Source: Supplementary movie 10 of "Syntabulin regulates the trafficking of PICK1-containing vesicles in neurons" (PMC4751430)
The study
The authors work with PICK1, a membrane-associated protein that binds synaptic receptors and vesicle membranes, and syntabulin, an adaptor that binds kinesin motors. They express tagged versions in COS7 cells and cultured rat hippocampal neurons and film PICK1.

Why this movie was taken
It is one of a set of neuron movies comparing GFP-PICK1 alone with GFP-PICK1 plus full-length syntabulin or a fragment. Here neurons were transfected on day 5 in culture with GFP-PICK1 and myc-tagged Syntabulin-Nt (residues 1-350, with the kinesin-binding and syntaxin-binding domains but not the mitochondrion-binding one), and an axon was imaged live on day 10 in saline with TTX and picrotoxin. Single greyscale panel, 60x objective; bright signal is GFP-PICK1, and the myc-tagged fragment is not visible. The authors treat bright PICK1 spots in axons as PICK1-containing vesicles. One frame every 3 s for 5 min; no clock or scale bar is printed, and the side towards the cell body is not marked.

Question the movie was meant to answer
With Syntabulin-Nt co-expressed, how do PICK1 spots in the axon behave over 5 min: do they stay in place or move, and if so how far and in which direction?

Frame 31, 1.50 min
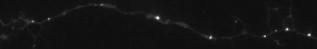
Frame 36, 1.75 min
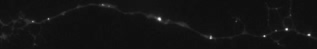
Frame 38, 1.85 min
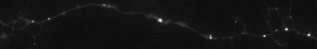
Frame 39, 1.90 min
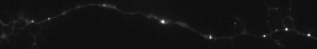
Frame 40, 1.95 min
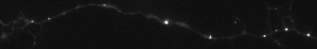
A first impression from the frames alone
A carrier leaves a fine side branch, joins the main shaft and continues with the majority traffic, hinting that the common direction is toward the cell body. Frames: a faint PICK1 spot creeps down a fine branch, reaches the junction at about 2.25 min, enters the shaft and turns the same way as nearly all other small carriers. It later passes the bright end spot at about 4.00-4.15 min. Established: if the fine process is a collateral of this axon, travel from branch into parent shaft is inward, toward the soma and usually dynein-driven. Inference: if the carrier kept its polarity at the junction, the dominant traffic is retrograde and the soma lies beyond the end the carriers run toward. This would give an unmarked movie a polarity clue and would change how Syntabulin-Nt is read: kinesin-driven export may be spared little while inward transport persists. Weak points are a single carrier, a possible turn outward at the junction, and possible crossing of another cell's neurite.

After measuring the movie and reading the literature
Carrier leaves axon side branch, joins main traffic
In one movie, one small spot of fluorescent PICK1 travels down a thin side process, joins the main nerve fibre and goes the same way as most other moving spots, but the paper marks that direction as away from the cell body and a single event cannot overturn that label.

The first reader saw a faint PICK1 spot come down a fine process, enter the main axon and turn the way most small carriers go. That is right, for 1 carrier at 1 junction in 1 movie. The spot stands 43-60 noise units above background and moves from (290, 15) at frame 31 to (298, 31) at frame 47; it had crept about 6 px since frame 1. It passes the junction in a frame or two at about 0.2 um/s, rests for about 90 s before the bright x=308 spot, merges with it at frames 80-82, and a similar spot appears beyond at frames 83-84. Drift and repeated frames do not explain it. The rightward majority in the shaft is supported by kymograph power (1.72 against 0.98-1.04 for shuffled frames). An automatic count of moving spots failed its shuffled control and is not used.

The inference is a different matter. The tests it needs, the soma or microtubule polarity in the same axon, cannot be run on this file. The one direct statement goes against it: Fig 5A shows this very field, same orientation, headed Proximal (left) and Distal (right), and Results say the vesicles moved toward the distal axon. The authors do not say how they knew, and their Introduction once says retrograde where the rest says anterograde or distal. That leaves some doubt, but one carrier cannot reverse the label.

The anatomy weakens the argument further. The fine process splits into a loop and reaches the shaft by two legs. The carrier used the right leg, which runs smoothly into the rightward shaft. This may be a collateral, a twig looping back or another neurite lying along the axon; one channel cannot say. A second spot in the same process moved outward. In the reader's favour, there was no pause at the junction and the left end is fan-like. Diffuse-signal taper and motion of dim processes did not discriminate.

In movie 9 (full-length syntabulin) one clear carrier also runs rightward but none was seen leaving a branch. Movie 8 (PICK1 alone) shows no bias (1.03).

Cargo passing from branch to junction is already counted in worm neurons, and vesicles are said to pass branch points in hippocampal axons. What remains is one unreported PICK1 example. Its direction relative to the soma is untested; I give about 15% to the label being reversed. Finding the soma or imaging EB3 in the same axon would settle it.

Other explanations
1. Label inverted, common traffic inward (the reader's idea), about 15%. For: smooth branch-to-shaft passage without junction pause, n = 1; fan-like left end; one 'retrograde' in the Introduction, probably a slip because Results, Discussion and Fig 5A say anterograde or distal. Against: explicit label and text. Neutral: dim-process motion equal on both sides (0.174 left, 0.177 right) and diffuse signal not monotonic along the shaft.
2. Another transfected neurite, or the same axon crossing itself, lies along the shaft: perhaps 35%, not exclusive with the label being right or wrong. For: two-legged loop, other processes crossing nearby. Against: nothing direct; one channel cannot test it.
3. The spot at frame 84 was shed by the x=308 spot, about 15%; it affects only the last step.
4. Noise, drift or compression: excluded by signal size and step continuity.

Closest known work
PMC11234195 (opened in passages), nearest on the event: C. elegans PLM neuron, counts synaptic vesicle precursors at an axon branch point, including retrograde ones arriving from the branch (26 in 10 animals). Same: cargo going from branch to junction. Differs: species, cargo, known polarity. Left as new: one example with PICK1 in a rat hippocampal axon.
PMC4751430 (source, opened in passages): same movie; reports distal movement; does not follow the branch carrier.
PMC2908741 (opened in passages): hippocampal culture, states vesicles can move through branch points. Differs: recycling synaptic vesicles, no polarity inference.
PMC3103415 (opened in passages): presynaptic transport vesicles move both ways in young cortical axons; nothing on branch junctions found.
PMC5397401 (abstract only): microtubule polarity and branch points in zebrafish sensory axons, the kind of measurement needed here.

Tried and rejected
Automatic spot-linking count of direction: 7 right and 1 left in movie 10, mirrored control reversed, but the shuffled null gave 10 and 3, so rejected; in movie 8 it followed background haze (45 tracks, 19 right, 18 left); in movie 9 it found 2 right, 0 left. Diffuse-signal taper and left-versus-right process motion as polarity clues: did not discriminate. Junction pause as a sign of motor reversal: none at the junction, a long dwell 1 um beyond, so ambiguous. Movie 9 as a replicate: its clear carrier runs along the horizontal axon, not out of a branch. Three searches on branch transport showed nothing on PICK1 at branches.

